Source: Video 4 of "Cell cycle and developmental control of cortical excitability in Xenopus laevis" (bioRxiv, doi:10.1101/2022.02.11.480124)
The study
The authors film the cortex (the plasma membrane and the cytoplasm just beneath it) of Xenopus laevis oocytes, activated eggs and embryos, and measure how filamentous actin (F-actin) behaves there over time.

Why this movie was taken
To follow one cell continuously before, during and after artificial egg activation. The oocyte is mature (arrested in meiosis II) at the start. Ionomycin, a calcium ionophore used to mimic fertilization, is flowed into the chamber and later washed out. Single grayscale panel: GFP-UtrCH, a probe for F-actin (brighter means more F-actin). Swept-field confocal, 60x objective, maximum intensity projections; the field shows a patch of cortex about 100 µm wide. Scale bar 20 µm. The clock (min:sec) counts down from 13:40 to 00:00, then counts up to 56:55. Ionomycin goes in at 01:10 on the countdown and is flushed out at 3:55 counting up. Distinct frames are roughly 10 s apart (inferred from the frame count).

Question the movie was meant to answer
Does the pattern or behaviour of cortical F-actin change over the recording, and if so when and how?

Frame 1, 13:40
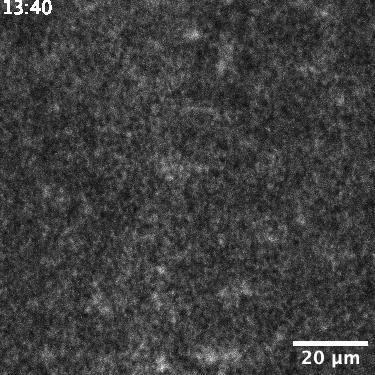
The mature oocyte is waiting in meiosis II, its cell cycle held by high Cdk1 activity and the APC/C inhibitor Emi2. Beneath its plasma membrane lies a thin actin cortex that supports the surface and its microvilli and surrounds the docked cortical granules. Actin there turns over continually, with assembly driven by Rho-family GTPases through formins and Arp2/3 and balanced by disassembly. In Xenopus eggs, fertilization raises cytosolic calcium, which triggers granule exocytosis and cortical contraction and, through CaMKII and calcineurin, releases the arrest so that cyclin B is destroyed and Cdk1 activity falls. Ionomycin will imitate that calcium signal, testing whether the same cortex reorganizes its F-actin as the cell moves from arrest into cycling.

For now the cell is unstimulated, more than 12 minutes before the drug. GFP-UtrCH reports a low, fairly even F-actin mesh with scattered, irregular denser patches, mostly a few micrometres across, and one faint arc about 10 µm long. The patches could be local bursts of assembly, clustered microvilli or small folds of the surface. They show no regular spacing or shared orientation, so the resting cortex looks heterogeneous but not patterned. One frame, with a weak and noisy signal, cannot show whether the patches are stable or turning over.

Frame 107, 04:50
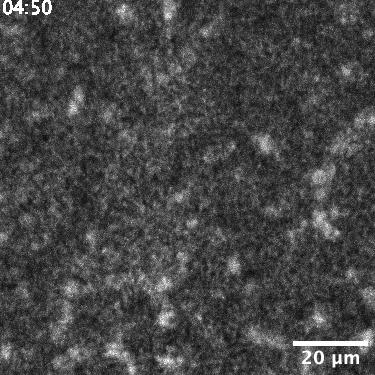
The arrested cortex is gathering more of its F-actin into local, slow-changing clusters, and it does so before any ionomycin arrives. GFP-UtrCH patches become denser and more numerous over nearly nine minutes, some joining into short, irregular chains. This answers the earlier question about stability: a branched cluster holds its place from about 09:20 to 04:50 while changing shape, and a compact patch nearby lasts about three minutes. Others fade or reorganize.

Individual filaments probably turn over within these patches, with local assembly or crosslinking maintaining each site; the probe cannot separate the two. Small folds or clustered microvilli would also look dense in a projection, and slow settling against the coverslip or a focus change could add to the rise. No travelling waves or regular spacing are evident at this sampling, so the pre-activation baseline is patchy and gradually drifting, and ionomycin's effect must be judged against that drift.

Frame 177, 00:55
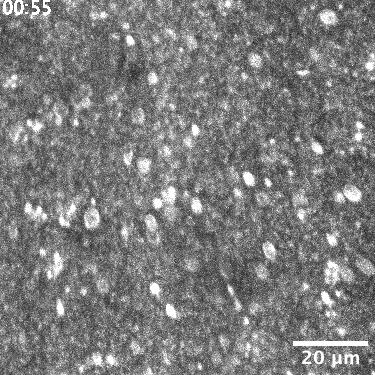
The egg now appears to be answering the calcium rise with cortical granule exocytosis, assembling F-actin around the emptied granules. The old irregular patches hold through 00:00, 70 s after ionomycin. Compact GFP-UtrCH spots, about 1 µm across, then appear abruptly: about 10 at 00:05, 37 at 00:15 and 64 at 00:25. Rings up to 4-5 µm across follow from 00:25.

In Xenopus, actin coats assemble on fused granules, close their fusion pores and retrieve the membrane (PMC7348895). Two behaviours fit: one ring at 00:25 has become a dense spot by 00:35, as a closing coat would, while other rings keep their diameter and brighten until 00:45, as if still gathering actin. Granules are unlabelled, so other actin-rich pits or protrusions remain possible.

The cortical sheet moves too. Between 00:00 and 00:25 it drifts and spreads by a few percent per frame, perhaps pulled by contraction elsewhere. From 00:45 to 00:55 it slides 4-8 µm while structures converge by about 10% along both axes, so contraction is probably starting here. Focus, lost around drug addition, or tilt could contribute. The mesh is brighter by 00:55; no waves are evident.

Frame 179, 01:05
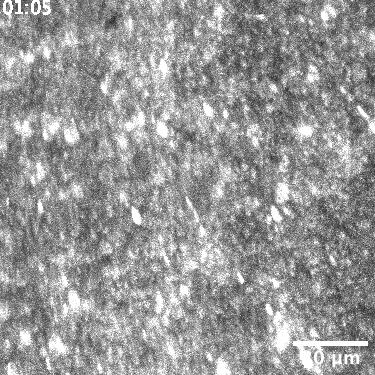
The activated egg's cortex now seems to be contracting, pulling its surface along as a connected sheet. Recognisable groups of GFP-UtrCH spots and one linear structure keep their arrangement yet travel about 20-27 µm in roughly 10 s, too far and too coherently for local assembly to explain. They also converge: structures farther behind move faster, so spacings shrink by about 10-20%.

In Xenopus eggs, calcium is known to trigger actomyosin contraction of the cortex toward the animal pole. Myosin-II is probably driving it here, although neither myosin nor the pole is visible. Egg rolling or medium flow could add to the drift, but would not by itself draw structures together, unless tilt foreshortens the surface.

The mesh is brighter, as expected if contraction concentrates F-actin, perhaps with new assembly. A large coat about 5 µm across appears smaller and denser after its move, consistent with closure, but motion blur limits that reading. No travelling F-actin wave is evident.

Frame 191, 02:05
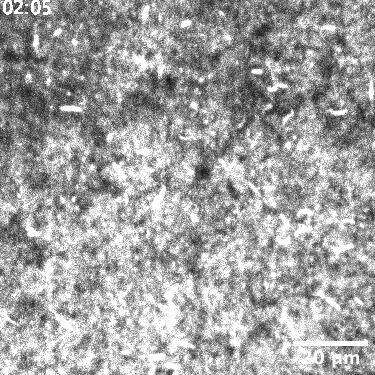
The contraction seems to have run its course in this patch, although the cortex is still sliding. Structures last draw together at about 01:15; from 01:25 their spacings hardly change while the sheet's travel falls from about 14 µm per 10 s to 8, 4 and, by 02:05, about 2.5 µm. Local shortening has probably stopped, with the remaining slide driven from elsewhere in the cortex or by the egg turning, and resisted by the compacted network.

GFP-UtrCH rises up to 01:15, when the mesh becomes crowded with fine clumps, and stays high over most of the field. Compaction and calcium-triggered assembly could both contribute. Because the cortex slid so far, much of what is in view is new territory, so loss of the earlier round spots does not prove that those coats closed. A few rings persist, perhaps late granule coats.

From 01:45, straight or curved rods, 2-6 µm long, stand out. They may be elongating microvilli, known after Xenopus activation, or compressed coats or folds. F-actin-poor gaps suggest uneven contraction, though surface tilt could dim some areas. No travelling wave is evident.

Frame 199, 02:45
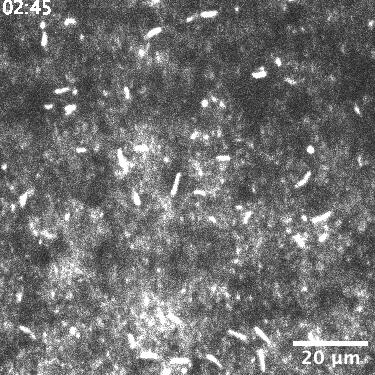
The cortex seems to be relaxing unevenly after its contraction. Between 02:05 and 02:35 the F-actin network around the central GFP-UtrCH rod shifts only about 1-2 µm in all, while near one edge it moves about 4-5 µm away from the centre. The mesh as a whole therefore stretches by about 1.5% per 10 s along that direction and hardly at all across it, as if myosin tension were falling or neighbouring cortex were pulling on one side. Some rods near that edge move differently from one another, so they may also be leaning. Flattening of the cell surface could also separate structures.

The mesh stays dense until 02:35, then dims everywhere by 02:45, while dozens of 2-6 µm rods stand out. The central rod and others persist, so these are largely existing F-actin bundles unmasked, not a new population. Rapid mesh disassembly is possible, but a focus or intensity-setting change could equally cause so abrupt and uniform a loss, which also weakens my earlier inference of compaction from brightness. Elongated microvilli still fit the rods best. No travelling wave is evident.

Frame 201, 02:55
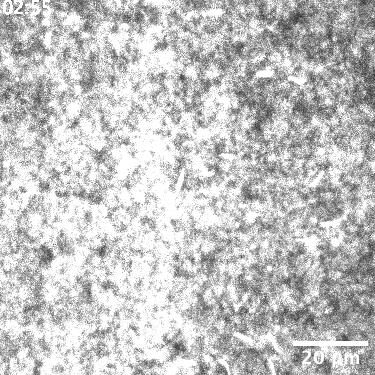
The cortex is still spreading gently, and its F-actin network appears to have persisted through the sudden brightness swing. The central GFP-UtrCH rod moves about 1 µm, while rods nearer the edge that stretched earlier move 2-4 µm the same way, widening one spacing from about 34 to 36-37 µm. This graded motion fits continuing relaxation, or a pull from neighbouring cortex, though flattening of the surface remains possible.

The mesh returns to near-saturated brightness within 10 s, while recognisable rods and several F-actin-poor gaps keep their arrangement. Disassembly and rebuilding of the whole mesh in so little time, with the same gaps restored, is unlikely, so the dimming at 02:45 was probably a change in imaging settings or focus, and I would drop mesh disassembly as an explanation. Many rods are now masked by the bright mesh rather than demonstrably lost. Saturation also prevents any estimate of net assembly. No travelling F-actin wave is evident.

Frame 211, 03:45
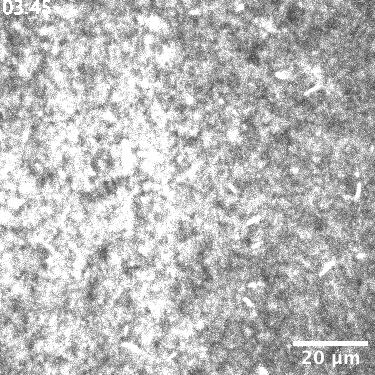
The cortex is still spreading, with several F-actin rods pivoting as they ride on it, which makes flexible protrusions more likely than fixed folds. Rods toward the edge that stretched earlier travel about 5-12 µm in 50 s, while the central rod moves only 3-4 µm. One spacing grows from about 37 to 45 µm, and another, lying across that direction, from about 71 to 80 µm. The network is probably relaxing or being pulled outward in more than one direction, although flattening of the surface could contribute.

One GFP-UtrCH rod arches and swings by roughly 45° between 03:05 and 03:45, while its close neighbour hardly turns and looks shorter and rounder. Rotation of the whole sheet would turn both, so these are plausibly elongated microvilli anchored at one end and leaning differently. Several other short rods become distinct by 03:35; they may be growing, or emerging from a mesh that looks finer and less clumped there. No travelling F-actin wave is evident.

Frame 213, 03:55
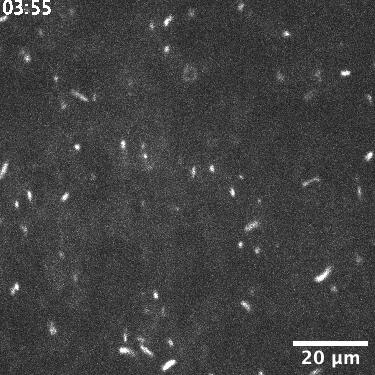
The F-actin rods are probably persistent structures lying above or below the cortical mesh, and the egg shows no clear response to ionomycin being flushed out at this moment. Several rods keep their places and orientations through the abrupt loss of mesh signal. The central one moves only about 1 µm and a longer neighbour about 2 µm, so the local sheet remains nearly still.

Two rods that stood out at 03:45 are now faint, while other short rods are sharp. Uniform rescaling would not reorder their brightness, so a focus shift, perhaps from the flush, probably contributes, as it may have at 02:45. Real mesh loss cannot be excluded, but the earlier rebound argues against it.

Dozens of GFP-UtrCH spots and rods, about 1-5 µm long, are now distinct, including where the mesh was saturated, so they need not be newly assembled. Leaning microvilli still fit, but compressed granule coats beneath the membrane would too; one faint ring about 4 µm across may be a late coat. No wave is evident.

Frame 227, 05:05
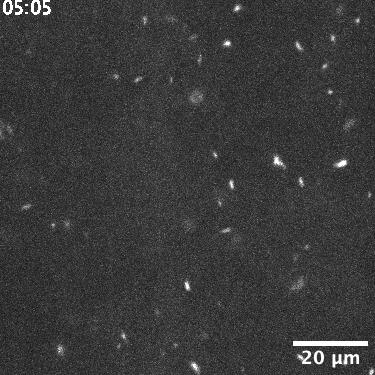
The cortex seems to have switched from spreading to drawing together again. The faint F-actin ring and a persistent bright rod toward one edge close from about 53 to 42 µm apart, fairly steadily over 70 s, and other tracked pairs also converge. Residual or renewed actomyosin tension could do this, although tilt or cortex flowing in from outside the field could contribute.

The GFP-UtrCH mesh stays dim for the whole interval, unlike the 10 s dip at 02:45. A real fall in F-actin is now more plausible, but focus or settings remain possible, especially since most rods vanish at 04:05 and several return by 04:15.

The ring fills in yet stays about 4 µm wide, which argues against a coat steadily closing; a stalled coat is possible. One rod pivots by roughly 80° and looks shorter while its neighbour barely turns, again favouring flexible protrusions. Another becomes diffuse, and a branched cluster brightens after 04:15, so individual structures may be turning over. No travelling wave is evident.

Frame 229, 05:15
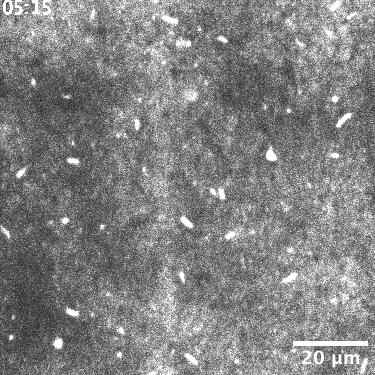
The cortex seems to have kept its F-actin mesh through the dim minute, so my 05:05 suggestion of a real fall in F-actin now looks unlikely. GFP-UtrCH brightens over the whole field within 10 s, as at 02:55, too fast and too uniform for rebuilding a network. Three diffuse patches seen at 05:05 become sharp rods about 4-5 µm long, while a previously bright rod nearby looks smaller. A focal shift through structures at different depths probably explains this and the sudden appearance of other rods, so neither shows new assembly.

The sheet slides together by about 1-3 µm and still draws in slightly: the filled ring and the edge rod go from about 42 to 41.5 µm apart, and a wider pair closes by 2-3%. Actomyosin tension probably persists, but weakly. The mesh has broad denser and sparser regions 10-20 µm across. They could reflect uneven compaction, surface tilt or local assembly; one frame cannot show whether they travel.

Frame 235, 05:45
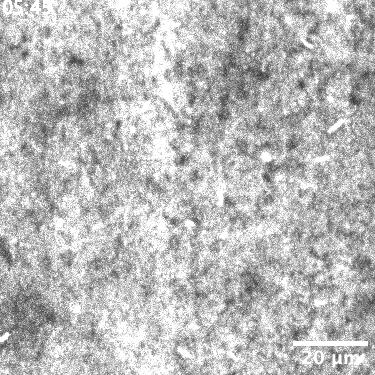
The activated cortex is finishing its gentle draw-in and coming to rest, while some F-actin rods shift independently of it. The mesh closes by about 1% along both axes from 05:15 to 05:25, then hardly moves to 05:45, so any remaining actomyosin tension is probably balanced. Against it, the central GFP-UtrCH rod drifts about 0.4 µm one way while the mesh beside it goes 0.5 µm the other, and the long rod nearest one edge moves about 2 µm where its mesh moves 1 µm. Spacings between rods therefore change in opposite senses without the sheet itself straining unevenly. One nearby rod pivots by about 40°. Flexible protrusions, such as elongated microvilli, would behave this way.

The filled ring is still bright at 05:25 but absent at 05:35, although rods near it remain visible. A late granule coat may have dispersed or been internalized, but loss from the focal depth is equally possible.

The broad dense and sparse regions stay in place, so they show no wave-like travel over 30 s; uneven illumination may contribute. At 05:45 the mesh abruptly brightens and looks clumped, with F-actin-poor gaps a few micrometres across. A settings or focus change may be exposing existing texture; real reorganization needs to persist to be convincing.

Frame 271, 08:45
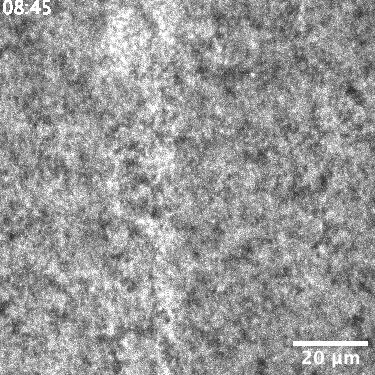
The activated cortex seems to be losing its large F-actin rods and settling into a finely clumped mesh that remakes itself quickly, about ten minutes after ionomycin. One GFP-UtrCH spot and a rod stay within about 1 µm from 05:45 to 06:15, but neither is evident by 06:45. Rods become scarce by 07:15, and only a few small spots remain afterward. Elongated microvilli may be shortening as activation subsides, or late granule coats dispersing; slow focal drift could also hide them.

The clumped texture seen at 05:45 persists, so it was not a one-frame change. Its clumps and gaps, a few micrometres across, are largely unrecognisable after 20 s, an interval over which the arrested cortex kept much of its pattern. The sheet meanwhile shifts only about 0.2 µm per 10 s, spreading very slightly, so sliding cannot explain this; local assembly and disassembly have probably sped up. Release from the meiotic arrest could permit it. Rearrangement is not yet rhythmic: clumps do not return to the same sites at a regular interval, and no wave is resolved.

The broad dense band I considered possible uneven compaction keeps one position throughout, so it is probably largely uneven illumination.

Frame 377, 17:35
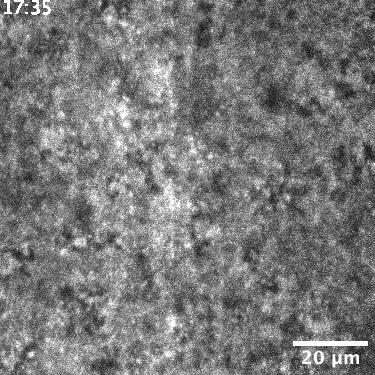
The activated cortex is becoming rhythmic: from about 13-14 min its F-actin begins to brighten and dim at the same sites roughly every 50 s. The fine GFP-UtrCH mesh is little altered at 10:15 and still rearranges irregularly. After about 14 min, clumps a few micrometres across tend to be replaced by gaps about 30 s later and to return about 20 s after that. The recurrence is weak and out of step across the field, but the arrested cortex showed none, and the sheet moves too little to produce it.

Repeated local assembly followed by delayed disassembly is probably beginning, as in an excitable system. In activated frog eggs and embryos, Rho-dependent F-actin patches propagate as waves (PMC10918254), so release from meiotic arrest may have permitted this state; neither Rho nor Cdk1 is reported here. Recurrence at fixed sites does not show travel, and no long front can be followed.

Broader denser and sparser regions, roughly 10-30 µm across, also come and go around the fixed illumination band, changing more slowly over tens of seconds. F-actin-poor gaps 1-4 µm wide appear from 13:15; organelles shifting beneath the membrane could add to these. Overall signal is modestly lower by 17:35, perhaps partly bleaching.

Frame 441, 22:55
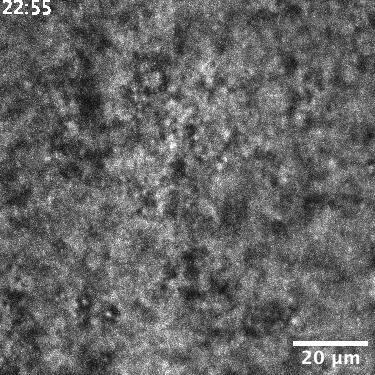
The activated cortex is now pulsing regularly, with F-actin at each site rising and falling about every 51 s some 24 minutes after ionomycin. GFP-UtrCH clumps tend to give way to gaps after 30 s and to reappear after 50 s, and the recurrence is clearer than before 17:35. Swings also grow relative to the dimming mean signal. Assembly and delayed disassembly therefore probably cycle locally, out of step between neighbouring areas, as expected of an excitable cortex.

One F-actin-poor strip shows the cycle: it clears at 21:55-22:05, has refilled by 22:25, and clears more deeply by 22:45-22:55. Its straight edge could hint at uneven scanning illumination, but that would not come and go. Two bright spots about 1 µm wide also appear at 22:35 and acquire dark surrounds of several micrometres by 22:55. F-actin puncta may be followed by local depletion, although organelles pressing on the mesh could look similar.

Small patches appear to shift by a few micrometres within a pulse, but pulsing at adjacent sites could imitate this, so travelling fronts remain unproven. Bleaching or slow focus drift could explain the falling mean, so net F-actin loss is not established.

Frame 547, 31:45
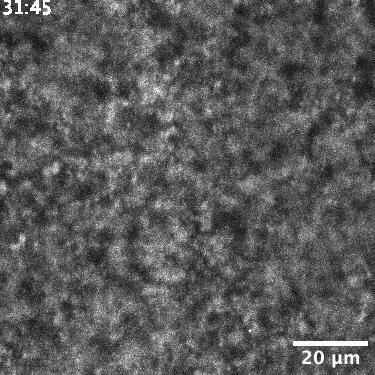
The activated cortex keeps its roughly 51-52 s F-actin rhythm, which is at its clearest around 24-27 min, about 25-28 minutes after ionomycin. GFP-UtrCH clumps and gaps, mostly 3-15 µm across, alternate at the same sites, and their swings continue to grow relative to the falling mean. One compact spot stays within about 1 µm from 25:55 to 27:15 while the mesh around it changes, which favours cycles of assembly and disassembly over sliding of the sheet, unless the spot is not anchored in the cortex.

The F-actin-poor strip at 22:55 has refilled by about 23:25. The two spots in dark surrounds are gone by 23:05, leaving gaps that fill soon after; another bright spot at 26:35 is replaced by a gap at about the same place 10 s later. Dense F-actin followed by local clearing fits delayed inhibition, though an organelle passing beneath could also leave a gap.

A faint arc roughly 10 µm long at 28:55 and a short band at 30:15 could be fragments of fronts, or bundles or folds. Travel remains unproven, because sites that pulse in sequence and sites that pulse independently look alike at this patch size and interval. The rhythm becomes slightly less sharp toward 31:45.

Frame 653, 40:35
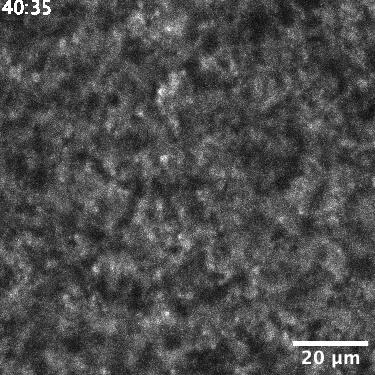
The activated cortex is still pulsing, but its F-actin cycle is slowing, from about 54 s near 32 min to about 60 s by 40 min, some 42 minutes after ionomycin. GFP-UtrCH clumps and gaps, mostly 2-10 µm across, also keep their pattern slightly longer, and the swings grow further relative to the mean. A gap about 6 µm wide opens from 34:15, loses about half its local signal at 34:35 and has refilled by 35:05. An irregular cluster about 7 µm across, with a thin tail, builds up between 40:15 and 40:35, at a site that was also dense near 39:45.

Slower assembly, later arriving inhibition or slower disassembly could each lengthen the cycle; the probe cannot separate them. In frog embryos the period of such waves rises through interphase (PMC10918254), so cell cycle progression could be responsible, although the cell's stage is not marked here. Bleaching lowers brightness but would not lengthen the rhythm.

The tail and several faint arcs resemble wave fragments, but none can be followed as a front, so travel is still unproven. Organelles moving beneath the membrane or slight focus changes could alter single patches.

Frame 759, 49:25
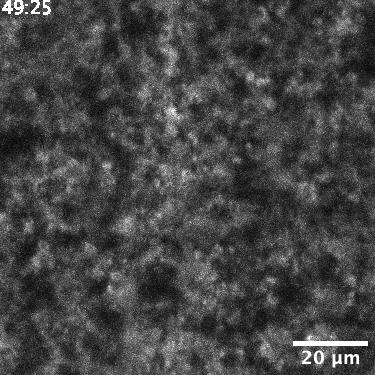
The activated cortex now varies its F-actin in slower, stronger and coarser pulses, about 51 minutes after ionomycin. The GFP-UtrCH cycle lengthens from about 63 s to 70-73 s, and clumps and gaps become wider than at 25 min. F-actin-poor areas 5-12 µm across become common from 44:55, while dense patches stay bright between them, so uniform bleaching alone cannot explain the stronger relative contrast.

Individual sites show the cycle. The cluster seen at 40:35 dissolves by 41:05. A gap about 8 µm wide clears at 43:25-43:55 and dips again, less deeply, about 80 s later. Another opens at 46:15, fills by 46:55, and opens again at 47:25-47:35, about 75 s later. The gap at 49:25 lies roughly 12 µm away, at a site that was dense between clearings, so this is repeated local clearing in neighbouring places and not one lasting gap that drifts.

Coarser structure could mean that assembly spreads farther before inhibition catches up, and a longer period is known in frog embryos as interphase proceeds (PMC10918254). Organelles pressing beneath the membrane or focus drift could darken patches, but would not readily produce this rhythm. No long front can be followed, so travelling waves remain unproven.

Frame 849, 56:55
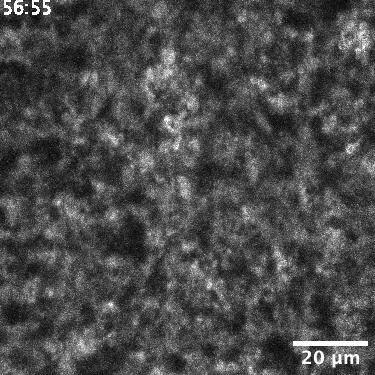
The activated cortex is pulsing at its slowest and strongest, with F-actin cycling about every 70-80 s some 58 minutes after ionomycin and forming curved structures beside depleted areas. At 54:15-54:45 a gap about 10 µm wide falls to roughly half its local GFP-UtrCH signal while an arc along its edge peaks. The edge is dense again at 55:35-55:45 and rising by 56:55, 60-75 s apart, whereas the gap itself stays depleted longer and refills only by 56:25. Neighbouring places therefore recover at different rates. Excitable assembly followed by local inhibition could produce such an edge and gap; a slowly remodelling cluster, or an organelle pressing on the mesh, remains possible.

Elsewhere, the gap at 49:25 has filled by 50:35, and a dense cluster about 8 µm across builds within about 20 s up to 56:55. Relative to the mean, the swings are now more than twice those at 08:45, although their absolute size has changed little while the mean has halved, so bleaching or background could affect how large the growth is.

Over the recording, F-actin passes from slow patches, through contraction and rods, to a rhythmic mosaic. Its period is measurable; long-range travel of fronts is not established.

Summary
The mature egg holds its cell cycle in meiosis II, and calcium is known to release it by triggering cyclin B destruction. Before ionomycin, GFP-UtrCH shows a patchy, slowly changing F-actin cortex with no rhythm. Counting up, compact F-actin spots appear from 00:05-00:15, about 75-85 s after the drug, and rings from 00:25, probably coats on emptied cortical granules; one ring becomes a spot in 10 s. The cortex begins to converge by 00:45-00:55 and by 01:05 slides 20-27 µm in 10 s, probably an actomyosin contraction. It stops shortening by about 01:25, slows, spreads unevenly, and draws together again from about 04:05 to 05:25. F-actin rods 2-6 µm long, perhaps leaning microvilli, stand out from 01:45 and are scarce by 07:15. The finely clumped mesh that follows turns over faster than before activation. From about 13-14 min it pulses, first about every 50 s; after about 32 min the cycle lengthens to 70-80 s and coarsens. Abrupt brightness swings (02:45, 03:55-05:15) probably reflect focus or settings.

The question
Yes, cortical F-actin changes in both pattern and behaviour. The arrested cortex has slow patches with no recurrence. Activation brings spots and rings from 00:05-00:15, contraction from 00:45-00:55, and rods at 01:45-07:15. By 05:45-08:45 the mesh loses its pattern within about 20 s, faster than in the arrested cell. A local rhythm emerges at about 13-14 min, stays near 50 s until about 30 min, reaches about 60 s by 40 min and 70-80 s by the end. The authors' side-by-side recording of other cells agrees: the activated cortex repeats about every 55 s and the arrested one does not. Relative amplitude more than doubles from 08:45 to 56:55, although absolute swings stay similar while the mean signal halves, so bleaching and background limit that measure. Travel of fronts is not established here: patches shift by micrometres, but independent pulsing could look the same. In other frog eggs and embryos such patches propagate as waves (PMC10918254). One cell without a vehicle control cannot assign cause, and Cdk1 was not measured.

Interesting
1. F-actin rods pivot by 40-80° while neighbours barely turn (03:05-05:45), and some shift against the mesh beside them. They may be elongated microvilli anchored at one end and bending independently. Moderately sure of the pivoting, less of the identity. Test with a membrane marker, z-stacks and electron microscopy at fixed times, plus a granule-content label to exclude coats.

2. The cortex contracts, spreads, then draws together again; rods across the field close by about 10% along one axis and 5% along the other between 04:05 and 05:05. Tension may fluctuate after activation. Moderately sure of the motion, unsure of its cause, since tilt or medium flow could contribute. Test with myosin-II imaging, a ROCK inhibitor, laser cuts and mock flushes.

3. The F-actin rhythm slows from about 50 s to 70-80 s while clumps and gaps coarsen. Delayed inhibition may act later or farther as interphase proceeds. Confident of the lengthening in this one cell, unsure of its cause. Test by imaging active Rho with F-actin every few seconds in many cells alongside a cell cycle marker, measuring front travel directly, and holding Cdk1 active with non-degradable cyclin B.

